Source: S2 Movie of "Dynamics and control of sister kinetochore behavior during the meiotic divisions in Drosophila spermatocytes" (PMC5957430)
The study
The authors film living Drosophila melanogaster spermatocytes, in cysts released from dissected testes into culture medium, to follow spindles, chromosomes and kinetochores through both meiotic divisions.

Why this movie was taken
It is part of the description of the spindle in unperturbed meiosis I; no mutant or drug is mentioned. The cell expresses GFP-βTub56D (microtubules) and His2Av-mRFP (chromosomes); the caption does not give the colours, but grey is presumably tubulin and magenta histone. The movie covers a period after nuclear envelope breakdown (NEBD) I. Each frame is a deconvolved projection of 16 sections 500 nm apart, shown as a single panel. The white box outlines the imaged volume; its shape differs between first and last frame, so the view is probably rotated. White dots joined by a line are added annotations. Scale bar 4 µm. Stacks were taken every 10 s; the printed clock (0:00:00 to 0:00:37 over 38 frames) appears to count frames, not real seconds.

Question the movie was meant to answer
How are microtubules arranged over time relative to the chromosomes and the spindle poles after NEBD I?

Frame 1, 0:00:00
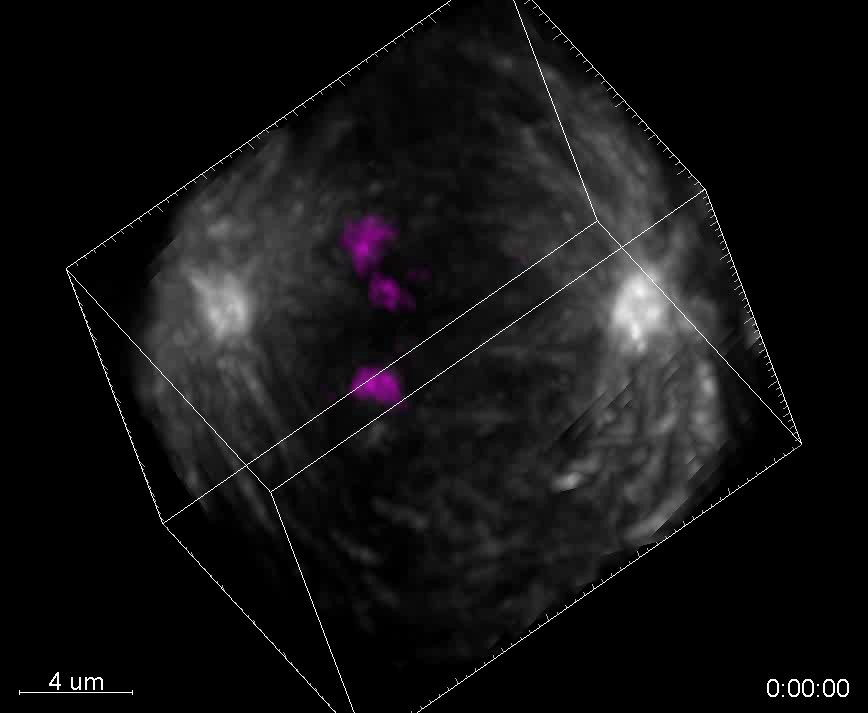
This is a Drosophila primary spermatocyte entering meiosis I. Its four chromosome pairs, three large bivalents (2, 3 and X-Y) and the tiny fourth, are known to be held together without crossovers, by male-specific conjunction proteins. The two sister kinetochores of each homolog normally act as one unit, so each bivalent must attach to opposite poles before homologs separate. GFP-βTub56D reports microtubules and His2Av-mRFP reports chromatin; the movie asks how centrosomal microtubules reach the chromosomes and become a bipolar spindle after NEBD.

The cell is probably in early prometaphase I. Two centrosomes already lie opposite each other, roughly 15 µm apart in this view, each a strong tubulin focus with a broad aster, so the poles are established before a compact spindle exists. Microtubules sweep around the periphery of a large, tubulin-poor central region, probably the former nuclear space; persisting membranes around it, known in these cells, may limit their entry. Three condensed chromatin masses, likely the large bivalents, sit apart inside it, nearer one pole in this projection, with no metaphase alignment. The fainter specks might include the fourth chromosomes, but I can't assign them. No robust kinetochore fibres are evident, though thin or out-of-plane attachments could be missed.

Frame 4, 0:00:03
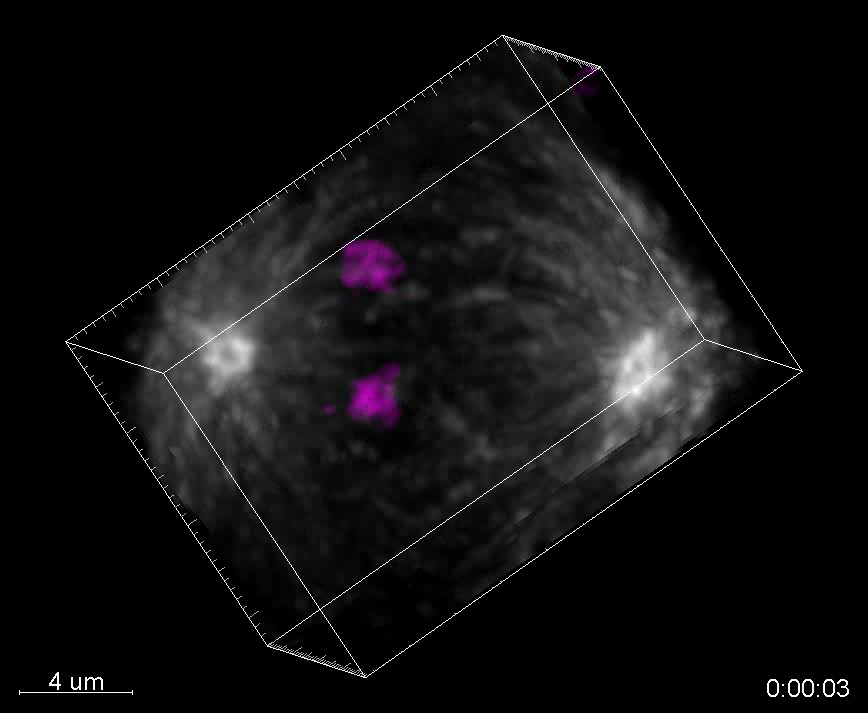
The spermatocyte seems to hold its early prometaphase layout over what is probably 30 s of real time: the centrosomes stay about 14.5 µm apart and no bivalent moves clearly toward the middle. Most of the apparent change comes from the view turning about roughly the pole-to-pole axis, so the upper two chromatin masses now overlap without having joined.

The turn does help with depth. The bivalents still lie about 5 µm from one pole and 9 to 10 µm from the other, so their offset is probably real rather than a projection effect. That would fit unbalanced or incomplete attachment. Astral microtubules arc from both poles around the tubulin-poor centre, and faint strands enter it from the farther pole. One strand briefly pointed toward a bivalent but did not persist in view, so I would not call it a kinetochore fibre. The nearer centrosome now appears as a tubulin ring with a dim core, possibly microtubules surrounding centrioles and pericentriolar material.

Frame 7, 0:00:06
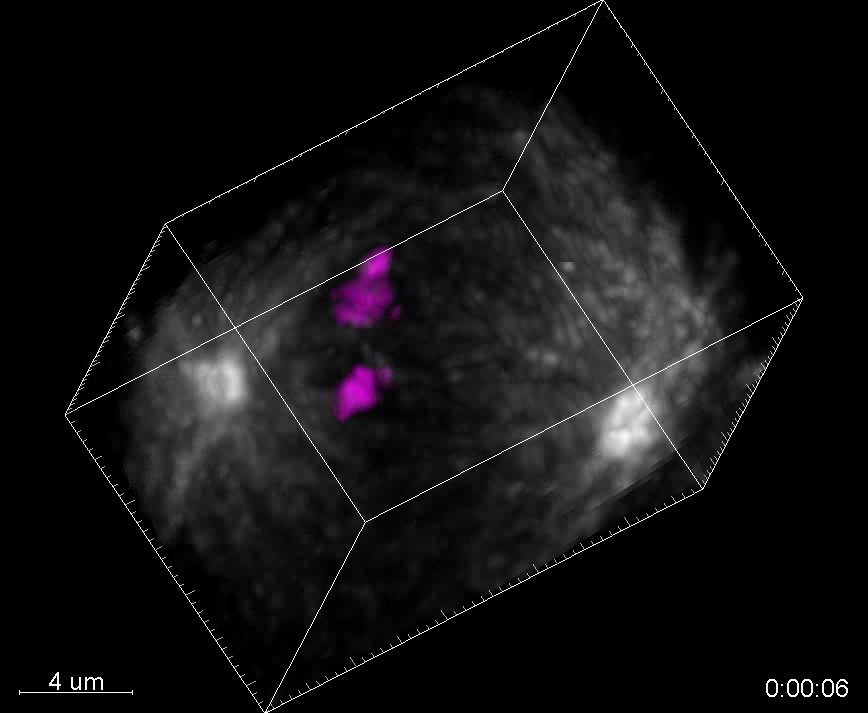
The spermatocyte still appears to be in early prometaphase, with no detectable progress toward a compact spindle over probably another 30 s. The centrosomes remain about 14.5 µm apart and the bivalents about 5 to 6 µm from the nearer pole, so neither the poles nor the chromosomes are making a net move. The two overlapping chromatin masses partly separate again as the view turns, supporting the reading that they are distinct bivalents.

The new angle shows the farther aster as a broad, curved sheet of microtubules that caps the tubulin-poor centre. This fits astral microtubules growing around the former nuclear space, perhaps because residual membranes deflect them. Faint strands extend inward from this pole but fade before reaching the chromatin. A dim tubulin spot stays beside the lone bivalent; it could be a short microtubule bundle seen obliquely, but no continuous fibre links it to a pole. The farther centrosome also briefly looked ring-like, so that appearance is not unique to the nearer pole and depends on viewing angle.

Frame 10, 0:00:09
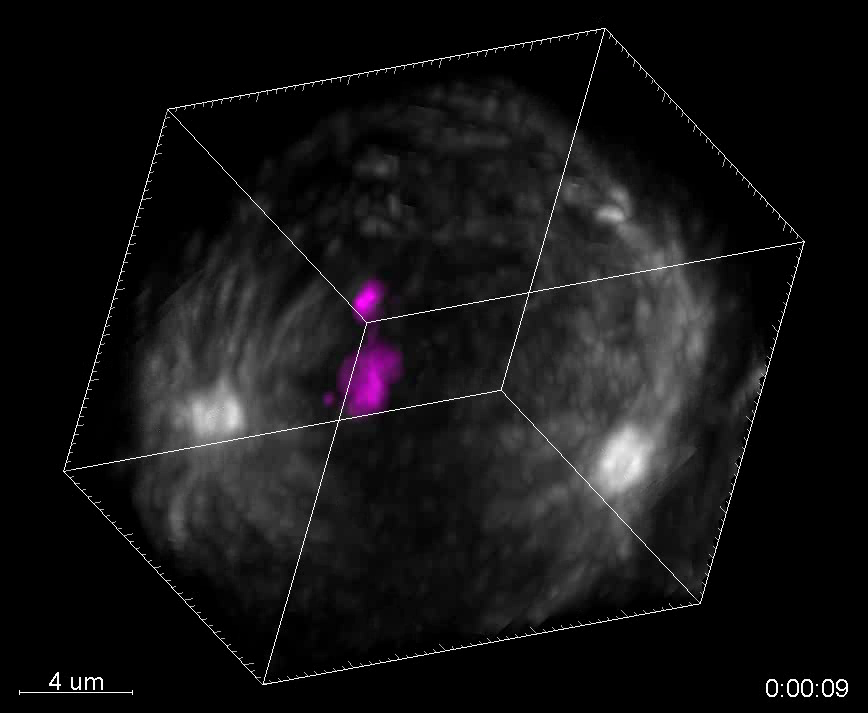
The spermatocyte is still in probable early prometaphase, and its microtubules lie mostly in a shell around the former nuclear space. As the view turns further, the farther aster is seen nearly edge-on as a curved rim, while the nearer one fans out in fibres that bend around the tubulin-poor centre. That the centre stays dim from this angle too supports real exclusion of microtubules, probably by residual membranes, though tubulin too sparse to detect could be present.

Poles remain about 14.5 µm apart. The chromatin appears 6 to 7 µm from the nearer one, but most of that is sideways offset: along the pole axis the bivalents are still near 5 µm, so nothing has congressed. The middle bivalent now overlaps the formerly lone one, leaving the third by itself; with the changing overlap, this confirms three separate bodies at different depths. A small His2Av speck lies on the poleward side of the formerly lone bivalent. It has stayed beside that bivalent on and off since the first half minute, so it is probably real and moving with it, either a fourth chromosome or protruding chromatin. The tubulin spot beside the same bivalent is no longer distinguishable, so a kinetochore bundle there remains unsupported.

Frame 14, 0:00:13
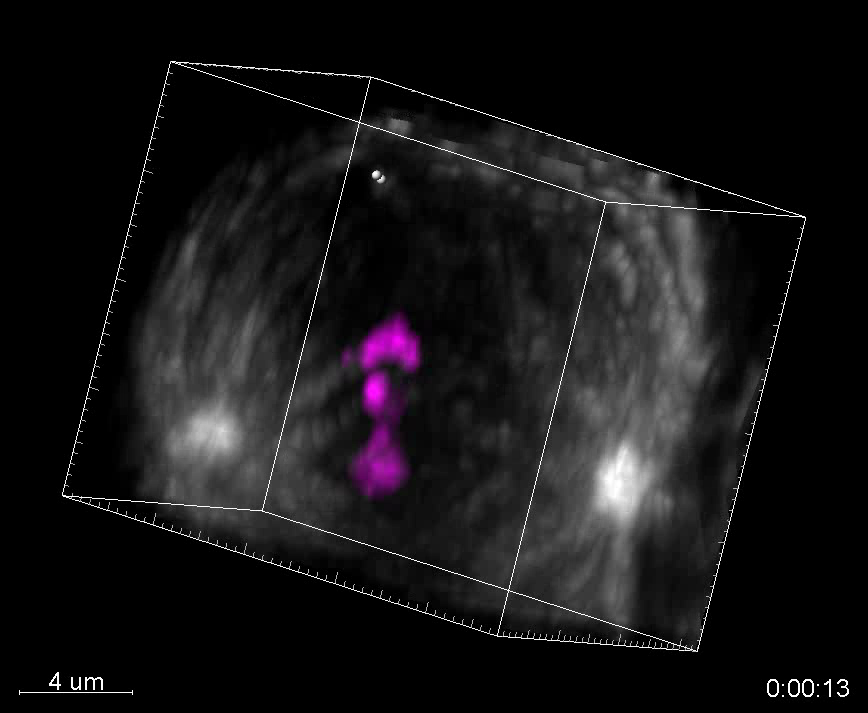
The spermatocyte remains in probable early prometaphase over roughly another 40 s, with its asters arranged around the former nuclear space rather than as a spindle through it. Seen from this side, long astral microtubules climb in arcs from each pole and converge toward the far side of the cell, while the space between stays tubulin-poor. This strengthens the case for a peripheral shell, probably guided by residual membranes. A bundle from the farther centrosome also points away from the chromosomes, as expected of an aster not yet focused into a spindle.

The poles stay about 14.5 µm apart. The turning view brings the three bivalents into a column across the pole axis, but because it turns around nearly that same axis, it cannot change how far along the axis they sit. All three now lie about 5.5 to 6 µm from the nearer pole, roughly 0.5 to 1 µm farther than before, a small shared drift toward the middle and not yet a metaphase alignment. Faint His2Av signal linking the lower two could be depth blur, so I would not call it a chromatin connection. Weak, partly beaded tubulin streaks lie between the nearer pole and the chromatin, but none resolves into a kinetochore fibre.

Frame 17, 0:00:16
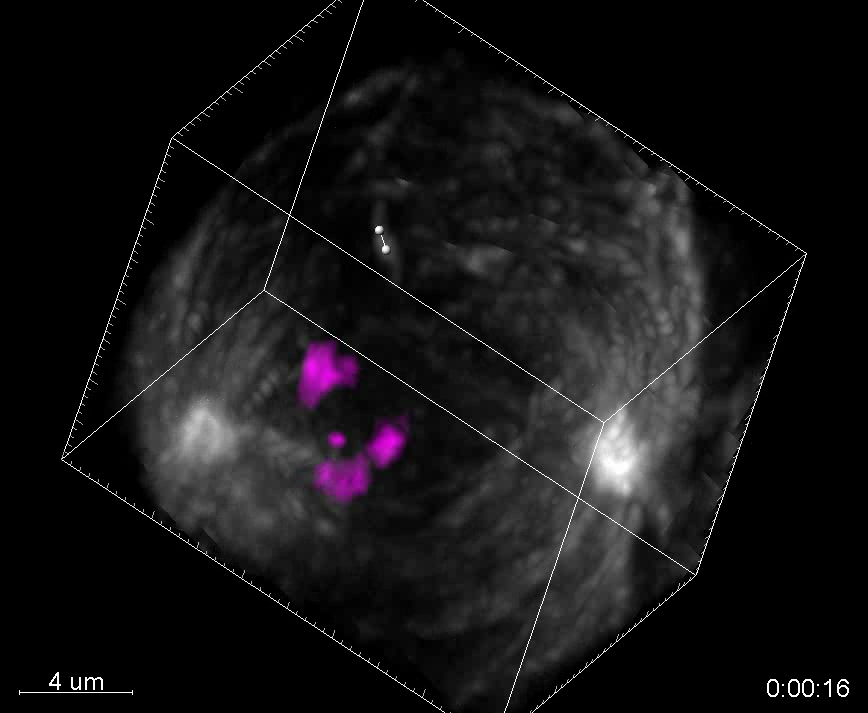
The bivalents have begun to move independently along the pole axis, while the poles stay about 14.5 µm apart. In probably 30 s the upper bivalent goes from about 6 to 3.9 µm from the nearer pole, the lower one from 5.8 to 4.9 µm, and the middle one the other way, from 5.4 to about 6.2 µm. The view turns around nearly the pole axis, so it cannot produce this spread. Poleward pulling of the upper bivalent at roughly 4 µm/min through an early attachment would fit, but kinetochores are unlabelled. A compact His2Av dot, about 0.6 µm across, now stands clear of the larger masses. It is a candidate fourth chromosome pair, though in another cell of this study the fourth chromosome's kinetochores carry almost no visible His2Av, so protruding chromatin is as likely. The middle bivalent stays bright and compact without it.

From this angle microtubules from both poles curve around a rounded, tubulin-poor space, fitting a shell around the former nucleus. A diffuse tubulin band reaches from the nearer centrosome toward the lower chromatin, and a beaded streak points toward the upper bivalent. These could be early chromosome contacts, but neither ends visibly on chromatin, and peripheral microtubules lying in front or behind would look similar.

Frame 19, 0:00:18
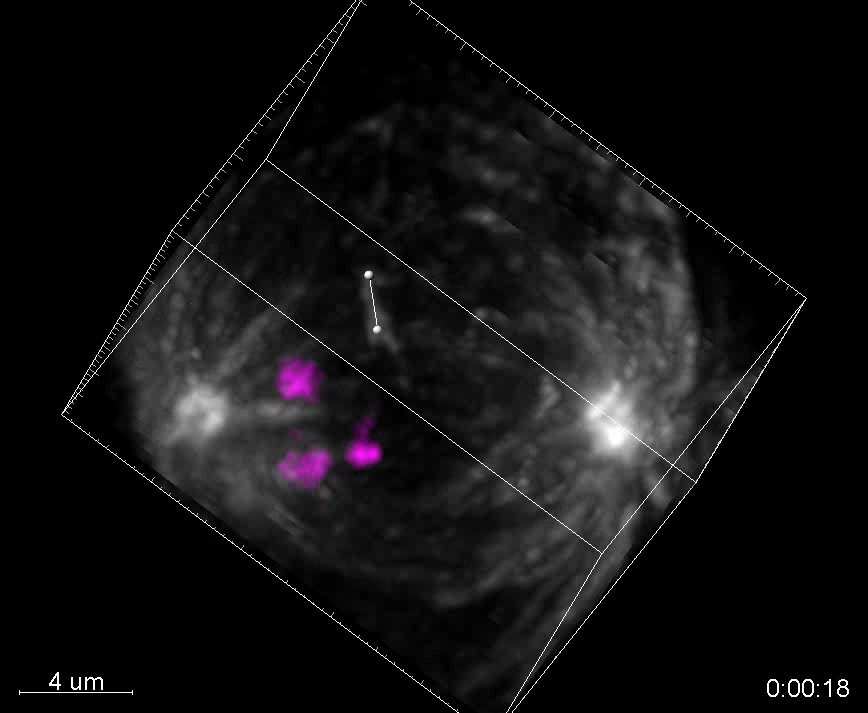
Microtubules from the nearer centrosome now seem to penetrate the former nuclear space instead of only skirting it. The diffuse tubulin band noted earlier now resolves into a straight bundle about 3 to 4 µm long, running from the centrosome into the gap between two bivalents. It ends level with them but not clearly on either, so it could be a first inward-growing bundle near the chromosomes, though not a demonstrated kinetochore fibre. Compared with the opposite view early in the movie, the nearer half of the space holds roughly 1.6 to 1.7 times as much tubulin signal, whereas its middle is no brighter.

The poles stay about 14.5 µm apart, while all three bivalents move roughly 0.8 to 1.3 µm closer to the nearer pole in probably 20 s, to about 3.1, 3.6 and 5.4 µm. This shift is real, because the view turns around nearly the pole axis. Poleward pulling through early attachments would fit, as would a shared displacement of the chromosomes within the spindle. The supposed fourth chromosome has faded, so its identity stays uncertain.

The annotation lies along a tubulin streak about 4 µm long with no visible connection to either pole or to chromatin. The way it swings as the view turns places it about 9 µm from the pole axis, so it lies well off to the side, not between the chromosomes. It was close to end-on earlier, so its longer appearance need not mean growth.

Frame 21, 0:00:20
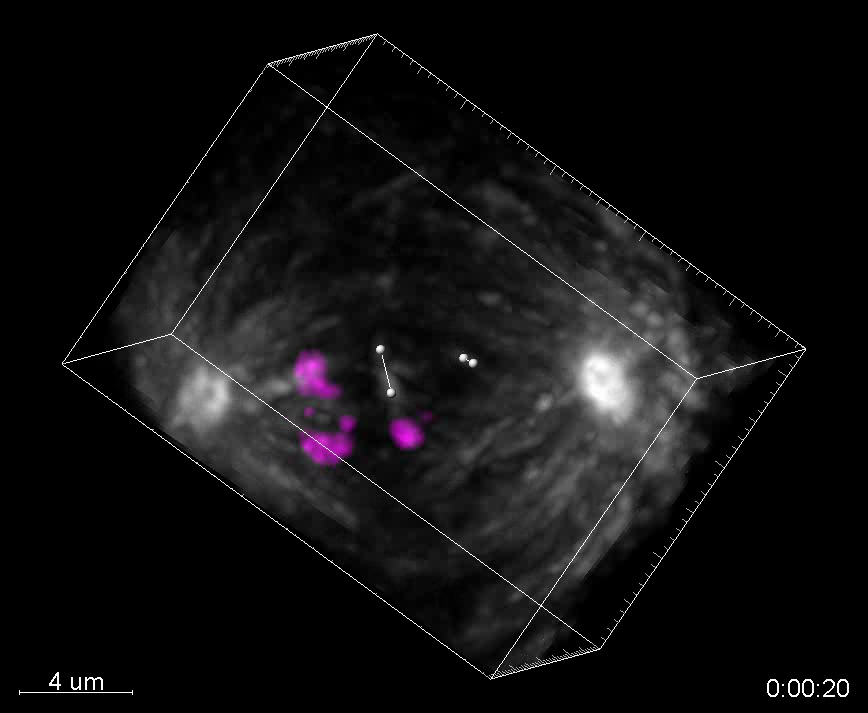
The spermatocyte now moves one bivalent abruptly toward the spindle middle while the other two stay near the closer pole. In the latest step, probably 10 s, the middle bivalent goes from about 5.1 to 6.7 µm from that pole along the axis, against 0.4 to 0.5 µm for the others. The view turns around nearly the pole axis, so it cannot create this shift. A newly gained pull toward the farther pole would fit, but one step is not enough to establish congression. The other two have regained only about 0.5 µm, so most of their earlier poleward shift persists.

Microtubules from the farther centrosome now form a clearer inward-directed array. A streak passes through a bright tubulin spot and fades 1 to 2 µm short of the middle bivalent, so attachment remains unproven. The opposite bundle reaches beside the upper bivalent. The interior streak is fainter and foreshortened; a second annotation marks a tiny tubulin patch, only about 0.5 µm long, that then fades. Several small His2Av bodies emerge near the bivalents, either fourth chromosomes or protruding chromatin.

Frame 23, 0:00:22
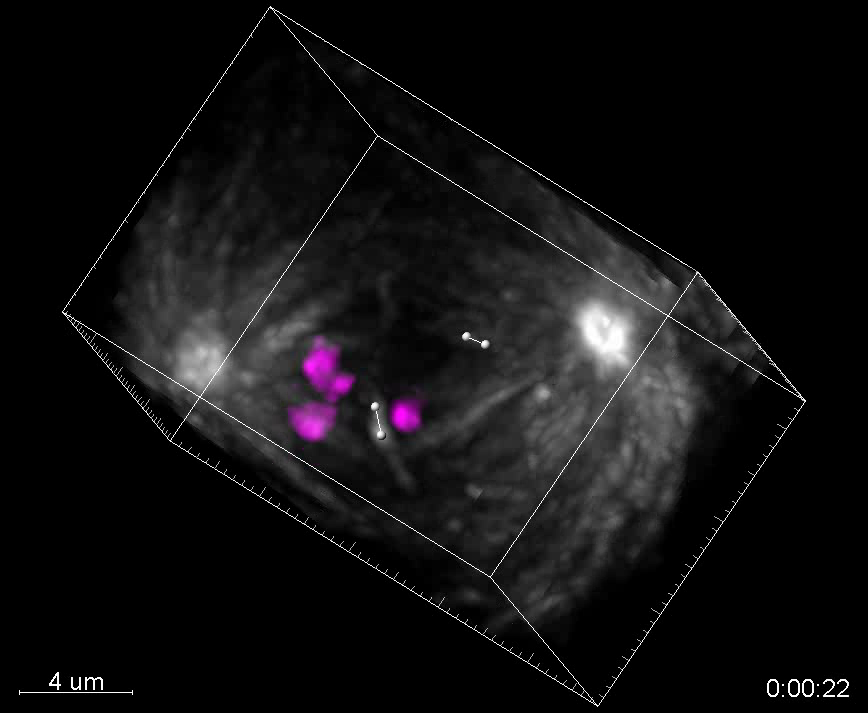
The middle bivalent has kept its new position, which strengthens the case that it has really moved toward the spindle middle. It lies about 6.9 µm from the nearer pole, roughly halfway along the axis, while its neighbours remain at about 3.7 and 4.1 µm. The farther centrosome now presents a straight bundle almost 5 µm long that ends about 1 µm from this bivalent, consistent with force from that pole, though still short of proven attachment. The bright tubulin spot now sits beside this bundle, so its earlier place along it was probably overlap.

The marked streak is again nearly 3 µm long and appears to cross the gap between the middle bivalent and the others, but only by overlap, since its swing with the turning view still puts it about 9 µm from the pole axis. It briefly overlapped the middle bivalent, then separated as the view turned, so it is not a fibre ending there. It could be a non-centrosomal bundle: in spermatocytes whose centrosomes are kept at the cell surface, microtubules grow from nuclear envelope remnants (PMC317275), and other work finds them nucleated at kinetochores and near chromatin (PMC4042853). Its distance from the chromosomes makes the envelope the likelier of the two, but this movie labels neither source.

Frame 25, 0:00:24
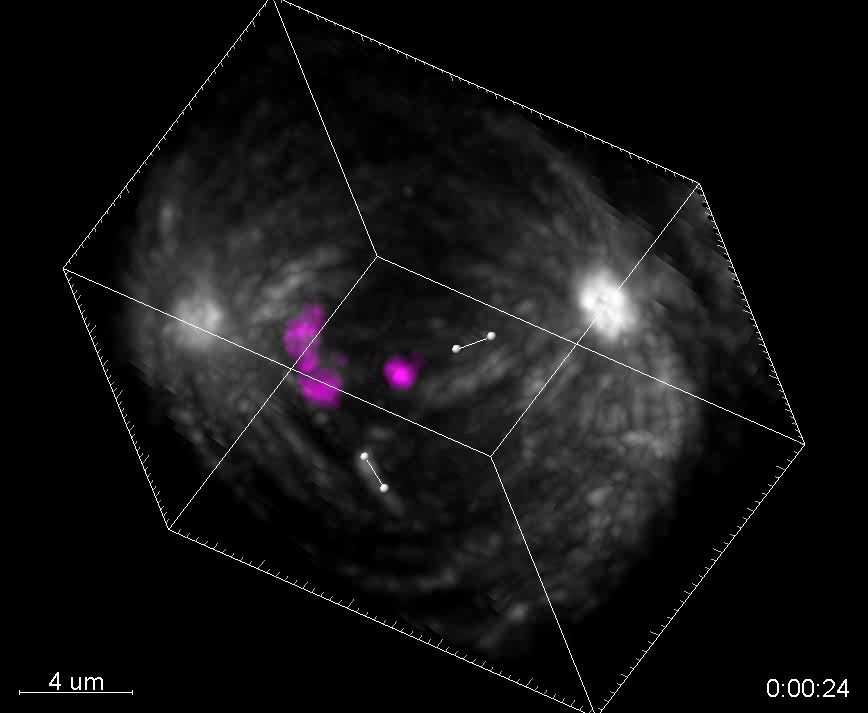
The middle bivalent is holding near the spindle midpoint, about 6.9 µm from the nearer pole along an axis of 14.3 µm. Keeping this place through another change of view supports real displacement, since the view turns around nearly the pole axis. The other two remain at roughly 3.5 and 4.1 µm, so congression is not coordinated among bivalents.

Whether the farther pole's bundle holds the middle bivalent is less clear. Midway through the turn it curved past to one side, roughly 1.5 µm away; now it looks like a broader set of strands aimed at the chromatin. It may be a microtubule bundle passing nearby rather than a kinetochore fibre.

The marked streak now sits about 3 µm from the middle bivalent, near the peripheral microtubules, as expected from its place far off the pole axis. Still unconnected to either centrosome in view, it could have formed on nuclear envelope remnants. The small His2Av body now bridges the other two bivalents, probably by overlap.

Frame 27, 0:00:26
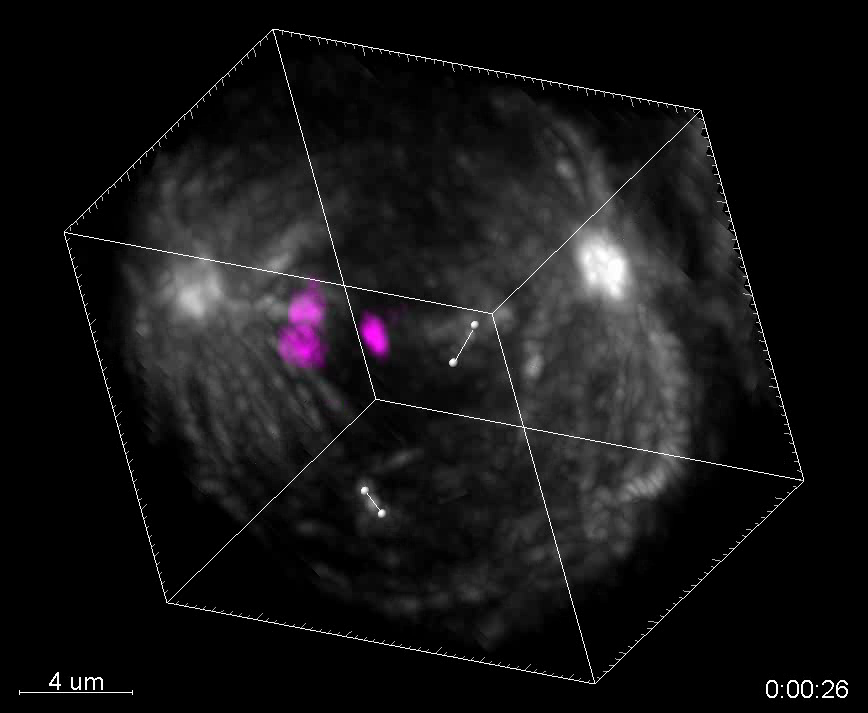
The middle bivalent has not held the spindle midpoint. It slips back toward the nearer pole, from about 6.9 to 6.1 µm, while the poles stay about 14.3 µm apart. One of the other two also slips poleward, by about 0.5 µm, whereas the third does not, so the movement is only partly shared. The view turns around nearly the pole axis and does not explain it. A back-and-forth movement under unbalanced early attachments would fit, so the bivalent's step toward the middle was real but not stable. The middle bivalent also looks oval, with its long axis across the spindle, so there is no visible stretching toward opposite poles, although depth blur could shape this.

The farther pole's strands now appear as a short, faint band, still aimed at this bivalent and ending roughly 1 µm away. On the other side, beaded tubulin spans the gap between the nearer centrosome and the upper bivalent; it is a candidate early attachment, though strands passing in front or behind could look alike. The first marked streak foreshortens to a dim patch, still with no visible link to either centrosome.

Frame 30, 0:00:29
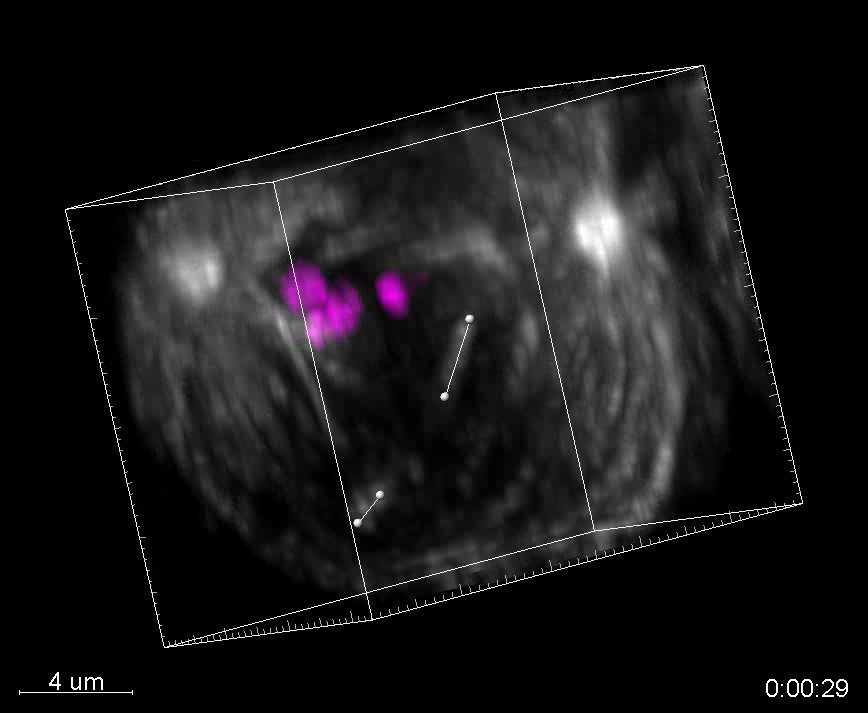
The farther pole's tubulin band now looks more like microtubules passing the middle bivalent than a kinetochore fibre ending on it. After seeming to close in on this bivalent, the band appears from the new angle as an arc running about 1 µm to one side, with fainter signal continuing past it. Its curve fits microtubules following the edge of the former nuclear space, probably along envelope remnants, so my earlier reading of force from this bundle on the bivalent is weakened. The space is nevertheless filling: at mid-spindle it now shows about 1.8 times the tubulin signal of the opposite view earlier on.

On the nearer side, straight astral fibres graze the paired bivalents and continue beyond them. That could allow side-on contact, but overlap in depth would look the same. A small His2Av lobe reappears beside this pair, still only a candidate fourth chromosome.

The middle bivalent stays about 6.5 to 7 µm from the nearer pole, with the poles about 14 µm apart, so there is no clear congression. The streak that now spans about 3 µm is the second one marked, which was only about 0.5 µm long when first annotated. The view was not then end-on enough to hide a bundle of this length in the same orientation, so it probably grew. It still joins neither centrosome. The first marked streak is foreshortened to about 1.3 µm.

